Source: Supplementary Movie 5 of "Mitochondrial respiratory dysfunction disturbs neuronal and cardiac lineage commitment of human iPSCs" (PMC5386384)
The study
The authors differentiate patient-derived human iPSC lines carrying different proportions of the mitochondrial DNA (mtDNA) mutation m.3243A>G into neurons and cardiomyocytes. They also use the human neuroblastoma line SH-SY5Y and a derivative without mtDNA (ρ0), made by growth in ethidium bromide for at least a month.

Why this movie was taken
It shows SH-SY5Y ρ0 cells in neuron induction medium (BDNF, GDNF, NGF, dbcAMP, ascorbic acid, plus uridine) on a Geltrex-coated surface; Supplementary Movie 4 is the wild-type counterpart. The file's own caption does not name the cells; the identity follows from the order in the figure legend. Single panel, greyscale transmitted light (looks like phase contrast), no fluorescent marker. The methods state imaging from day 4 to day 8 of differentiation at 30 min intervals; the file has 382 frames, about twice the number expected, so the time per frame is unsure. No clock or scale bar is visible in the first and last frames.

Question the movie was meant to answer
How do cells lacking mtDNA behave, in shape, number and condition, during neuronal induction?

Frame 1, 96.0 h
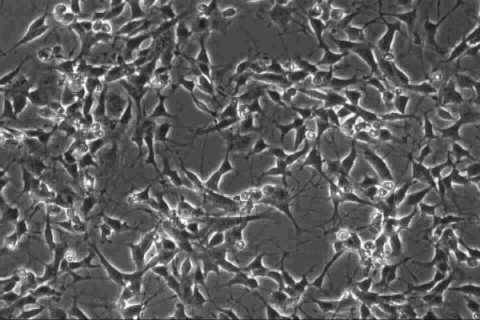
These are probably SH-SY5Y ρ0 cells, human neuroblastoma cells of sympathetic lineage that have lost their mtDNA. Thirteen core subunits of the respiratory chain and ATP synthase are mtDNA-encoded, so such cells cannot respire. From other work, ρ0 cells live on glycolytic ATP, partly spent importing into mitochondria to keep up their membrane potential, and need uridine because pyrimidine synthesis at DHODH depends on a working respiratory chain. BDNF, GDNF and NGF normally signal through TrkB, RET and TrkA, while dbcAMP activates PKA; together they favour neurite growth and slower division. The movie asks whether cells without respiration can carry out and survive that programme.

At about day 4, the population is dense and mostly attached. Many cells have spindle or angular bodies drawn into tapering processes, and a few thin neurites cross cell-free Geltrex to reach neighbours, so adhesion and process extension do not strictly require respiration. Cells form strands and clumps around open gaps, suggesting cell-cell adhesion and tension along processes. Scattered rounded, refractile cells, singly and in clusters, have loosened from the matrix; some are probably dying and others perhaps dividing, which one frame cannot separate. Shape alone does not prove neuronal identity.

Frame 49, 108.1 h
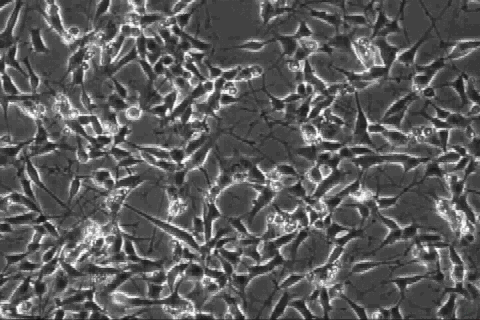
The ρ0 cells remain motile and keep rebuilding their network, so glycolysis is evidently paying for actin- and microtubule-driven movement as well as survival. Gaps open and close within about two hours as cells migrate, pull together and spread again, and almost none of the 96 h arrangement survives. Fine branching processes now cross the central gap, and some cells are long and bipolar. This suggests continued neurite extension, but processes also vanish as cells move, so there is remodelling rather than clear progressive maturation.

Refractile bodies gather into larger, granular clumps along the strands from about 102 h, and the largest, near the centre-right, has split into smaller groups by 108 h; image contrast steps up at about 100 h, so only the gathering, not the extra brightness just then, is biological. Their small, uneven pieces probably include dying cells and fragments swept together by moving neighbours; rounded dividing cells may contribute. Attached cells are closing in rather than thinning: bare matrix shrinks from about 20% of the field at 102 h to 15% at 108 h, so spreading, division or immigration more than offsets any loss. Without the wild-type movie, none of this can be attributed to missing mtDNA.

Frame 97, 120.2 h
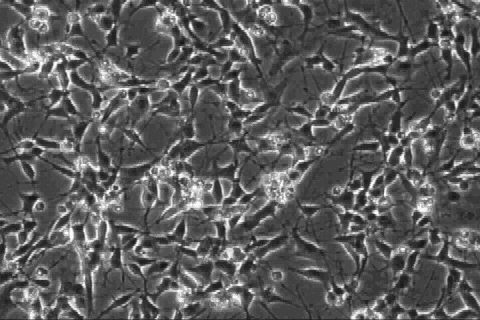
The ρ0 cells keep extending neurites, but the connections are short-lived. Around 116 h, a small group of cells sends several fine, nearly parallel processes across the central gap. By 118 h, processes there converge on a few cells in a star-like pattern, and by 120 h cell bodies and new strands have largely replaced it. Probably growth cones adhere to the matrix or to neighbours, and contractile tension then retracts the process or draws cell bodies along it. Neurite outgrowth therefore continues without settling into a stable network.

Refractile material now gathers more persistently than before. Scattered groups below the central gap compact into bright clumps by 116 h, and two large ones remain at 120 h, one a tight cluster of rounded bodies. Moving neighbours probably sweep weakly attached or dying cells together, though live cells may also be aggregating. The attached layer remains dense between them, showing no population-wide collapse, but the balance of death and division cannot be read without a viability marker.

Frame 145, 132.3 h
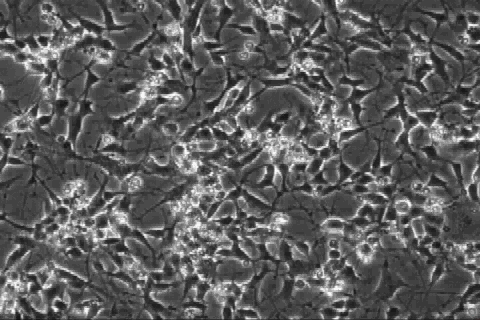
The ρ0 culture is redistributing its loosely attached, rounded cells and fragments more than adding to them, while the attached cells beneath keep moving and extending neurites. The left of the two large central clumps loosens by 122 h and becomes a broad granular patch of small bodies that persists to 132 h. The right one stays together but shifts, and at 124 h spindle-shaped cells converge on a bright focus at its edge, so cell traction is probably hauling it. Refractile groups are more scattered among the strands by 132 h, but they cover about 10% of the field throughout. Shedding and clearance or re-attachment are therefore roughly in balance, and aggregation of live cells could contribute to the groups.

Neurite outgrowth continues: at 126 to 128 h fine, branching processes mesh across an open gap below and right of centre, but by about 130 h cell bodies have moved in and broken it into smaller openings. Bare matrix shrinks from about 12% to 10% of the field, so the attached layer is still filling in slowly. There is no collapse and no stable network.

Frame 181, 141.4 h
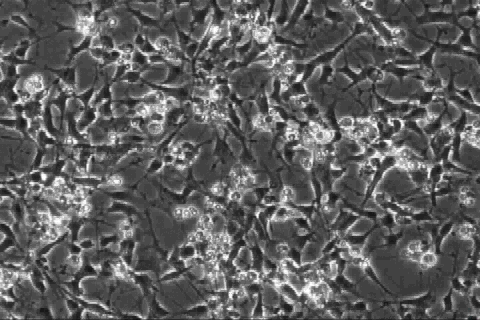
The ρ0 cells keep shedding rounded cells and fragments while the attached layer beneath stays motile, so the culture now holds two populations without either taking over. The broad granular patch below centre persists through about 137 h, then breaks into more separate groups. One compact cluster stands at the edge of a newly opened gap at 138 to 140 h and has loosened by 141 h. Such rapid gathering and dispersal fits weak adhesion among the bodies and towing by crawling neighbours. Many bodies have smooth, round outlines, as in the pair within the lower-right gap, so some may be intact detached or mitotic cells; the finer grains are more probably fragments of dying cells.

Attached cells still extend neurites: thin processes cross the central gap at about 140 h, and by 141 h cells have partly filled it. Outgrowth and traction therefore continue, probably on glycolytic ATP, again without a lasting network or a clear fall in attached density.

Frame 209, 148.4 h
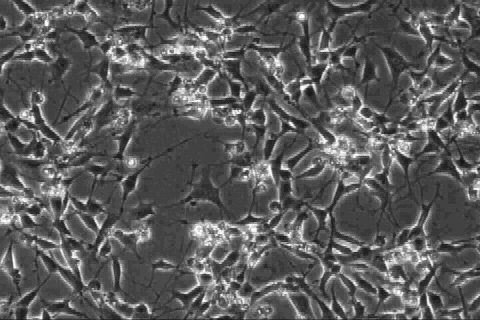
The ρ0 culture is disturbed abruptly at about day 6 and then opens up. Between consecutive views at 142.4 and 142.9 h the refractile area falls from about 11% to 7% of the field, although the field itself barely shifts. The wild-type movie has a break at the same frame, so both cultures were probably handled, perhaps fed, and loose rounded cells and fragments washed away; the pair in the former lower-right gap goes with them. Afterwards successive half-hour views resemble each other only about half as much, so attached cells rearrange faster. Fresh glucose and growth factors could explain that, but this is a guess.

Bare matrix grows from about 12% of the field at 142 h to about 20% by 146 h. A broad gap opens left of centre by about 145 h and is still largely open at 148 h, so it outlasts the roughly two-hour gaps noted earlier. Cells probably contract into the surrounding strands, though detachment during the disturbance could also thin the layer.

At 148 h a bipolar cell sends a long, thin, beaded process into this gap, and a flattened multipolar cell extends several processes inside it; right of centre, branched cells border a rounded opening. Lower crowding probably gives growth cones room, so this need not mean neuronal maturation.

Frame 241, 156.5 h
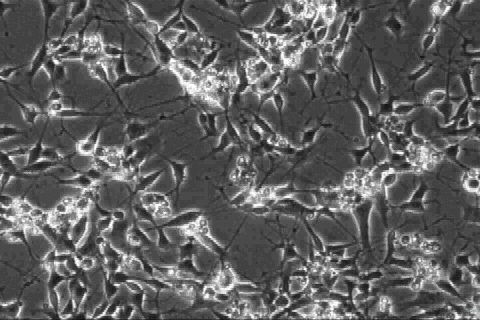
The attached ρ0 layer is opening up: cells are drawing into strands and clumps, leaving wider areas of bare matrix. The gap left of centre remains recognisable, though reshaped, and by 156 h open space extends across the centre and upper right. Fewer attached cells occupy these regions, while the lower part stays crowded. This is the clearest local thinning so far, but contraction and emigration could explain it as well as death.

The bipolar and multipolar cells seen in the gap at 148 h no longer hold those positions, so that outgrowth was again transient. Other cells now have small angular bodies and long, thin processes that cross the openings, some ending at clumps; lower crowding probably makes these easier to form and see.

Refractile material packs into a large upper-central clump, recognisable from about 151 h, probably pulled together by attached cells. Elsewhere, clusters of smooth, round bodies suggest whole detached or dying cells as well as debris. Neurite extension and apparent cell loss therefore continue together.

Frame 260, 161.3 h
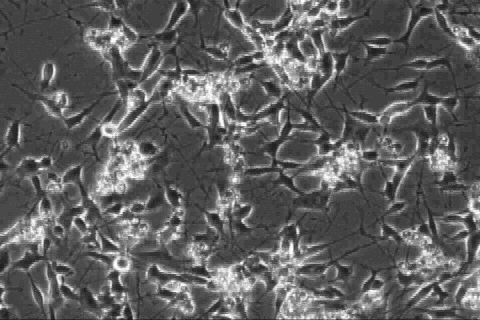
The ρ0 cells are condensing further: the attached layer draws into strands around a few compact clumps, while bare matrix spreads at the upper left, where only scattered cells remain by 161 h. Cells partly refill the central gap by 158 h, but open space returns to its left by about 160 h. Migration therefore still redistributes cells, and this thinning cannot be read simply as death.

The upper-central clump persists but separates from the refractile mass to its right. Left of centre, looser bodies pack by 159 h into an elongated clump that is shorter and broader at 161 h, probably compacted by traction and cell-cell adhesion. Its granular texture suggests fragments among rounded cells. Isolated bright, round cells nearby could be mitotic or detaching; no division is resolved.

Around these clumps, bipolar and branched cells still span openings with fine processes, so outgrowth continues despite probable cell loss.

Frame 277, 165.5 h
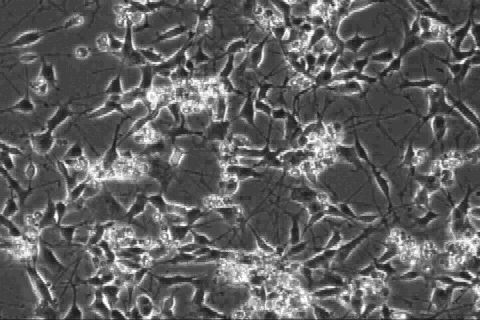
The ρ0 cells keep reshaping their clumps while attached neighbours stay motile, so the thinning does not progress evenly. Left of centre, the compact clump spreads sideways from about 162.8 h, and by 165.5 h it is a low, elongated band with an attached cell against it. Traction from adhering cells probably stretches this weakly bound mass. The upper-central clump persists.

A bright cell at the lower left, rounded since about 160.3 h, shows two touching bodies of unequal brightness by 162.3 h, which flatten beside each other by 162.8 h. Two hours of rounding followed by two bodies fits a division, the first suggestion that ρ0 cells still cycle here, though a neighbour could supply the second body. Another bright cell right of centre at 163.5 h turns angular by 164 h with no daughters resolved, so brief rounding alone is not evidence of mitosis.

The large gap below and right of centre is partly refilled by elongated cells by 165.5 h, while fine processes cross a new opening above it. Spindle cells also occupy the sparse upper left. Neurite extension and migration thus continue beside abundant refractile, probably dying material, with no collapse of the attached layer.

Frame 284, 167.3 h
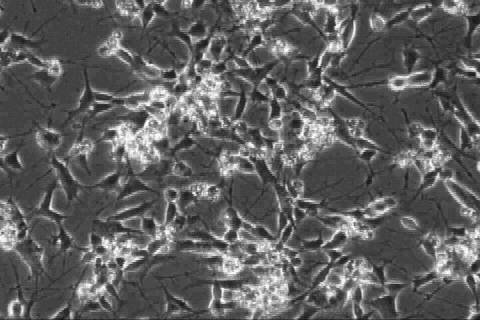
The ρ0 cells pull their refractile clumps back together while attached neighbours keep rearranging. The flattened band left of centre recompacts by about 166.6 h and abuts the upper-central clump by 167.3 h, so its earlier spreading was reversible. Weak cohesion and pulling by adherent cells probably explain this better than a burst of death.

Beside that clump, a bright angular cell rounds by 165.8 h, then loses its bright halo and is a small, dim, granular body by 167.3 h. It has not spread again and no daughters are resolved, so it is more likely dying, perhaps losing membrane integrity, than reattaching or dividing. At the upper right, a round cell at 165.8 h may become the elongated pair of joined bodies seen later, which would fit division, but its identity is uncertain at this sampling: neighbouring frames are often nearly identical, so new views come only about every half hour.

The central gap opens and then partly refills, while another clears to its right. Fine processes still cross open matrix, so motility and outgrowth continue alongside probable cell loss.

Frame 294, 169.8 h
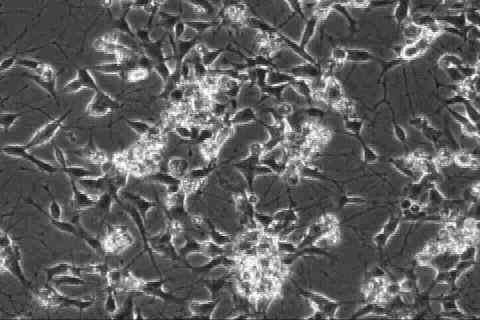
The ρ0 cells continue to consolidate refractile material into fewer, denser masses. Below centre, two neighbouring patches draw together from about 168.6 h into one tall clump by 169.8 h. Attached cells and processes now radiate from it over barer matrix, so inward traction is probably gathering both the clump and its neighbours; some of the clearing may be cell loss. The left and upper-central clumps part at 167.8 h, then stretch toward each other and nearly rejoin, again showing loose cohesion.

Below the upper-right opening, a granular body without a bright halo draws out by 169.6 h into a string of dark beads tethered to a fine process. It is probably a cell that has broken up, so not all dead material is bright and refractile. A bright cell above the left clump rounds up, stands free by 169.3 h and is a compact oval at 169.8 h; detachment or mitosis would fit, but no daughters are resolved. At the upper right, the joined pair noted earlier resolves into a single round cell by 168.6 h, which weakens the division reading.

Several long, fine processes cross the upper-right opening, so neurite extension persists while the attached layer thins locally.

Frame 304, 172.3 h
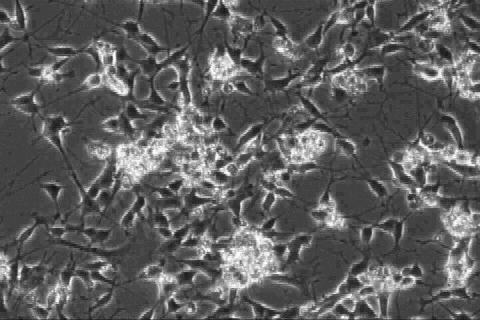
The ρ0 cells split and merge their clumps within the same two hours, so the refractile material behaves like a loosely cohesive mass pulled from several sides. By 170.3 h the top of the upper-central clump gathers into a separate knot, which is clearly detached by 171.6 h as cells clear from the matrix beside it. The rest joins the left clump, and the space the two enclosed fills with granular bodies by 172.3 h. Enclosed there is the dim cell that rounded at 165.8 h; it has stayed round for about six hours without spreading or dividing, which supports dying over reattachment. The clumps below and right of centre round up, which fits continued compaction by cohesion and traction, with dying cells probably part of the mass.

The bright oval cell above the left clump stays compact until about 171.6 h, then meets neighbouring bright cells and looks elongated by 172.3 h. Without resolved daughters, reattachment or clumping is as likely as division.

At the sparse left, a branched cell body trails a long, thick process by 171.8 h and keeps it at 172.3 h, so attached cells still polarise and extend.

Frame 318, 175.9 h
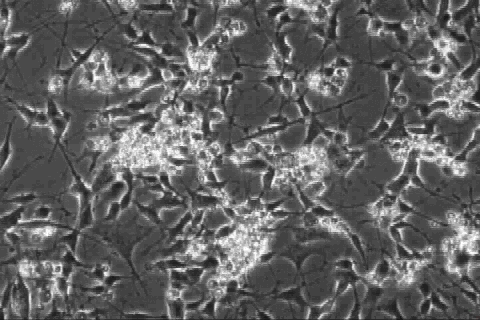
The ρ0 cells are still dividing, and this interval gives the best evidence so far. The branched cell at the sparse left, noted for its thick process, rounds up by 174.1 h with a tail still attached, is replaced by two joined round bodies at 174.6 h, and leaves two adjacent, attached, process-bearing bodies by 175.9 h. Mitosis fits this best, so carrying a long process probably does not mean this cell had left the cell cycle; the process also meets cells at its far end, however, and could belong to one of them. Glycolytic ATP and supplied uridine probably support the division. Other round, bright cells appear at the upper right and beside the right-hand clump at about the same time; two of them stay rounded and fade without resolved daughters, so rounding alone does not count divisions.

A bipolar cell in the upper-right opening apparently slides toward the centre between 174.6 and 175.4 h, trailing a long process that still spans the gap at 175.9 h.

The clumps right of and below centre lose their round outlines, so their compaction was reversible. At the lower right, attached cells align into a chain between clumps, while matrix clears at the lower left around a flattened, branched cell. Division may therefore partly offset cell loss.

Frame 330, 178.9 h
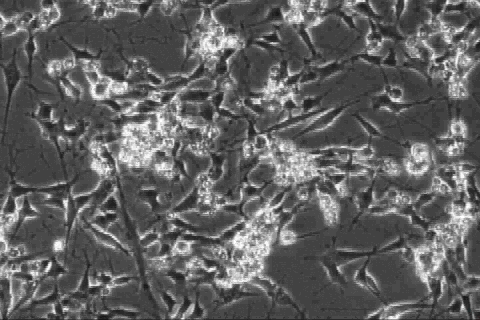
The ρ0 cells keep clumps only while attached neighbours hold them together. The band-like mass at the right gathers into a compact clump by 177.4 h, frays by 177.9 h, and is reduced to a small ring of rounded bodies by 178.9 h as cells to its left align in parallel. Changing traction probably pulls it apart. The clumps right of and below centre are nearly bridged at about 177 h, then part as bare matrix widens beside the lower one.

Neurite extension remains strong. A long, thick process lengthens from about 177 h and reaches from the left clump almost to the lower edge at 178.9 h. The process across the upper-right opening seems to persist for over three hours, with spindle cells aligning beside it, so some outgrowths outlast the gaps.

Above that opening, a smooth round cell at about 177 h is replaced by two smaller, touching bodies at 177.4 h, which become angular and attached by 177.9 h. This is probably another division, though the cell shifts between views. A round cell at the right stays rounded throughout, longer than typical mitosis, so it is probably loosely attached or arrested. A small, intensely bright body at the lower left persists from about 177 h, perhaps a condensed dying cell.

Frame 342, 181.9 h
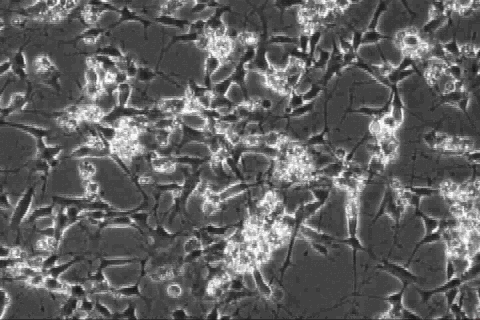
The ρ0 cells pull their refractile clumps into strands, the clearest sign yet that attached neighbours bear load on them. At the right, the small ring of rounded bodies merges with granular material, shifts upward after about 180 h, and by 181.9 h hangs as a narrow column from a branched cell. Below it, another small clump stretches into a tapering strand ending on a multipolar cell, whose process continues downward. Actomyosin traction, probably ATP-demanding, fits both.

The long process from the left clump keeps most of its length until about 179.9 h, but only a shorter, thinner one remains. The upper-right process is also lost, replaced by a rounded opening bordered by arched cells. The persistence noted at 178.9 h therefore lasted only hours.

The left clump compacts while the right-edge mass consolidates. The intensely bright lower-left body is indistinguishable by 179.9 h, so detachment or brief rounding remain alternatives to death there. A new round cell below could be mitotic or detaching.

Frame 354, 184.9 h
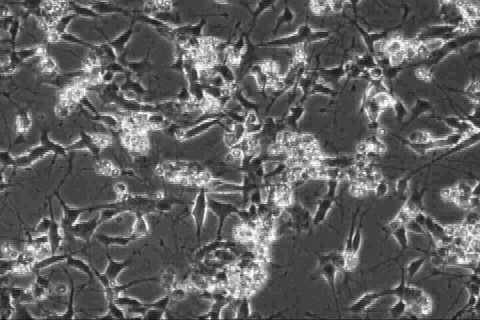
The ρ0 cells now visibly tow refractile material, the most direct support so far for the traction inferred earlier. The tapering strand below the right-hand clump shortens upward by 182.4 h and recompacts above its multipolar cell. By 183.4 h a small bright piece sits separately on attached cells below, and by 184.9 h it has travelled well into the gap with spindle-shaped cells. The main mass stays behind, so cohesion within it is probably weaker than the cells' grip; actomyosin contraction and migration would explain this.

Beside the lower central clump, an attached cell keeps a long process pointing into the gap through 183.9 h, then loses it within about half an hour, again retraction rather than stabilisation. The clump itself narrows and frays on its left, while the column at the right breaks into smaller groups.

The round cell below, first seen at 181.9 h, remains rounded without resolved daughters, which favours loose attachment, arrest or dying over ordinary mitosis. Attached cells elsewhere still extend processes.

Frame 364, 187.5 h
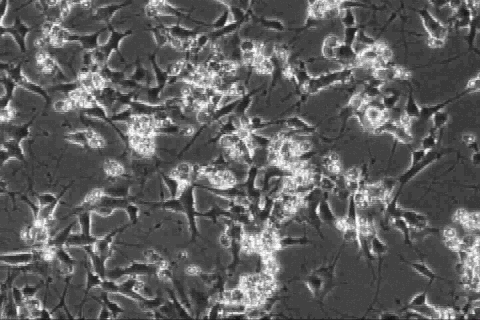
The ρ0 cells reverse the towing seen at 184.9 h. The small bright piece and its spindle cells stay out in the gap until about 186.2 h, with a process reaching back toward the main mass, then move back toward it by 187.0 h. By 187.5 h they merge with the mass's lower edge and trail long processes into the gap. Contraction of that linking process probably pulled them back, so the earlier towing was one phase of a tug-of-war rather than sustained directed transport.

At the right, the string of rounded bodies joining the ring-like cluster to the mass below breaks by 186.2 h. The lower mass then rounds up, but is split into smaller groups by 187.5 h. Across the opening between them, cells extend pointed processes by 187.0 h; half an hour later a thin one lies curved, which suggests slackened tension.

The lower central clump narrows to a column. Beneath the central band, an attached cell becomes clearly multipolar, so outgrowth continues beside abundant refractile, probably dying material.

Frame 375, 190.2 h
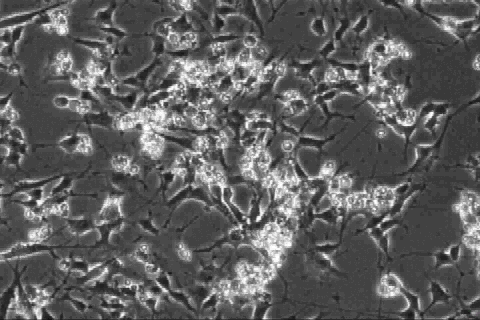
The ρ0 cells are sending new branching neurites into the opening right of centre, so they can still polarise late in the induction. Cells along its left margin are short and angular at 188.7 h; by 189.2 h one points into the gap, and by 190.2 h several have forked, tapering processes there. Over about an hour, this fits growth-cone advance with cell bodies following. Fine straight processes cross the matrix ahead of them, some perhaps guiding them, though contact is not resolved.

The attached cells also keep reshaping the refractile masses. The ring-like cluster narrows to a column by 188.5 h, then spreads into an arc, while the split lower mass regathers into a band by 190.2 h. The left clump loosens into an arm and a knot. Below the central band, the multipolar cell is no longer distinguishable; elongated cells now converge on the lower column, probably under tension.

A round cell at the gap's edge stays rounded from 188.7 h without resolved daughters, so mitosis, arrest and detachment remain possible.

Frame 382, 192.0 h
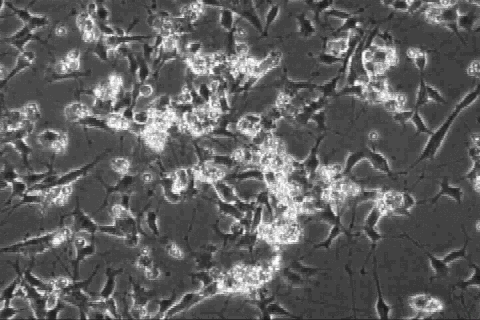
The ρ0 cells pull their central network apart into separate clumps joined by narrow bridges. A new opening appears above the left clump by 191.2 h, widens by 191.5 h and persists at 192.0 h. Below centre, the once broad column thins to a narrow neck by about 191.2 h, and the right-hand band separates into two masses. Contraction of attached cells toward each clump, with weaker cohesion between clumps, probably explains this.

The forked neurites seen at 190.2 h are no longer recognisable, another transient outgrowth. At the far right, however, a branched group is replaced by a long, thick spindle cell, so some cells still polarise. Two rounded cells beside the left clump at 192.0 h could be dividing or detaching.

By day 8, bare matrix covers about 28% of the field, against 18% at 96 h and only 10% at 132 h, and dark attached bodies number roughly 170, about half of those at 108 h, although cells hidden in clumps are missed. Refractile, probably dying material covers about 15%, yet many cells still move and extend processes. The wild-type counterpart starts sparser but nearly fills its field by this time, so the decline is not general to the protocol. Unequal starting density still keeps it from being tied to missing mtDNA alone.

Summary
SH-SY5Y ρ0 cells, if the legend order is right, cannot respire. From other work, ρ0 cells make enough ATP by glycolysis to grow but need uridine, because DHODH depends on respiration (PMC13053058). From 102 to 132 h the layer of spindle and angular cells fills in, with bare matrix falling from about 20% to 10% of the field. Cells migrate, open and close gaps, and send out neurites that usually vanish within hours, while refractile rounded cells and fragments gather in clumps. At 142.4 to 142.9 h about a third of the refractile area disappears between two views and movement then quickens. The wild-type movie breaks at the same frame, so the cultures were probably handled, perhaps fed. Afterwards bare matrix widens, and long, beaded and branched processes show clearly by 148 h. After 156 h the layer draws into strands and clumps, which attached cells pull together, stretch and split, most plainly at 181.9 to 187.5 h, probably by actomyosin traction. One likely division (174.1 to 175.9 h) and two possible ones (160.3 to 162.8 and 177 to 177.9 h) occur. By 192 h attached cells are sparse between bright clumps, yet still spread, move and extend processes. The file holds about 191 distinct views, so one every 30 min, consistent with the methods.

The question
The movie answers this partly. In shape, the cells can polarise and grow long or branched processes (148.4, 181.9 and 190.2 h), but no stable network forms. In number, dark attached bodies stay near 310 until about 137 h, then fall to roughly 170 by 192 h as bare matrix rises to 28%; death, detachment, emigration and packing into clumps cannot be separated. In condition, refractile material regrows after 143 h to about 15% of the field by 160 h and then levels off, which suggests continuing detachment and death without complete collapse. Movie 4 gives a contrast: the wild-type cells start sparser (about 43% bare against 18%), bear long processes, and nearly fill the field by 192 h, though bright patches appear where they pile up. The failure to expand is therefore specific to the ρ0 culture. Missing mtDNA is the likely cause, but different starting density and the ethidium bromide selection are not excluded. Neuronal identity, viability and cell-cycle exit need markers.

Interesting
The decline starts after the day 6 disturbance, and not gradually from 96 h. If it was feeding, washing may have removed weakly attached ρ0 cells while wild-type cells kept their hold. Confidence is high for the step, low for the cause. Repeating the run with and without the medium change, with an adhesion assay, would test it.

A process-bearing cell rounds with its tail attached and apparently leaves two process-bearing cells (174.1 to 175.9 h). Neurite-like shape may therefore precede cell-cycle exit. Confidence is good for the division, lower for who owns the process; faster imaging with H2B, FUCCI and a sparse membrane label would test it.

Attached cells tow refractile clumps and sometimes reverse (181.9 to 187.5 h), so the clumps behave as weakly cohesive loads. Confidence is high for the movement, moderate for traction. Blebbistatin and traction-force imaging would test the mechanism. Some material is surely not healthy: one cell rounds, dims and stays round for six hours (165.8 to 172 h). Annexin V with a membrane-impermeant dye would show how much of each clump is dying.

Neurites rarely outlast the gaps they cross; even one spanning over three hours is gone by 181.9 h. Outgrowth may be affordable on glycolysis while stabilisation fails, but that is a guess: moving neighbours or an immature state could also explain it. Tracking neurite lifetimes in density-matched wild-type and ρ0 cells, with mtDNA restored in cybrids, would separate these.

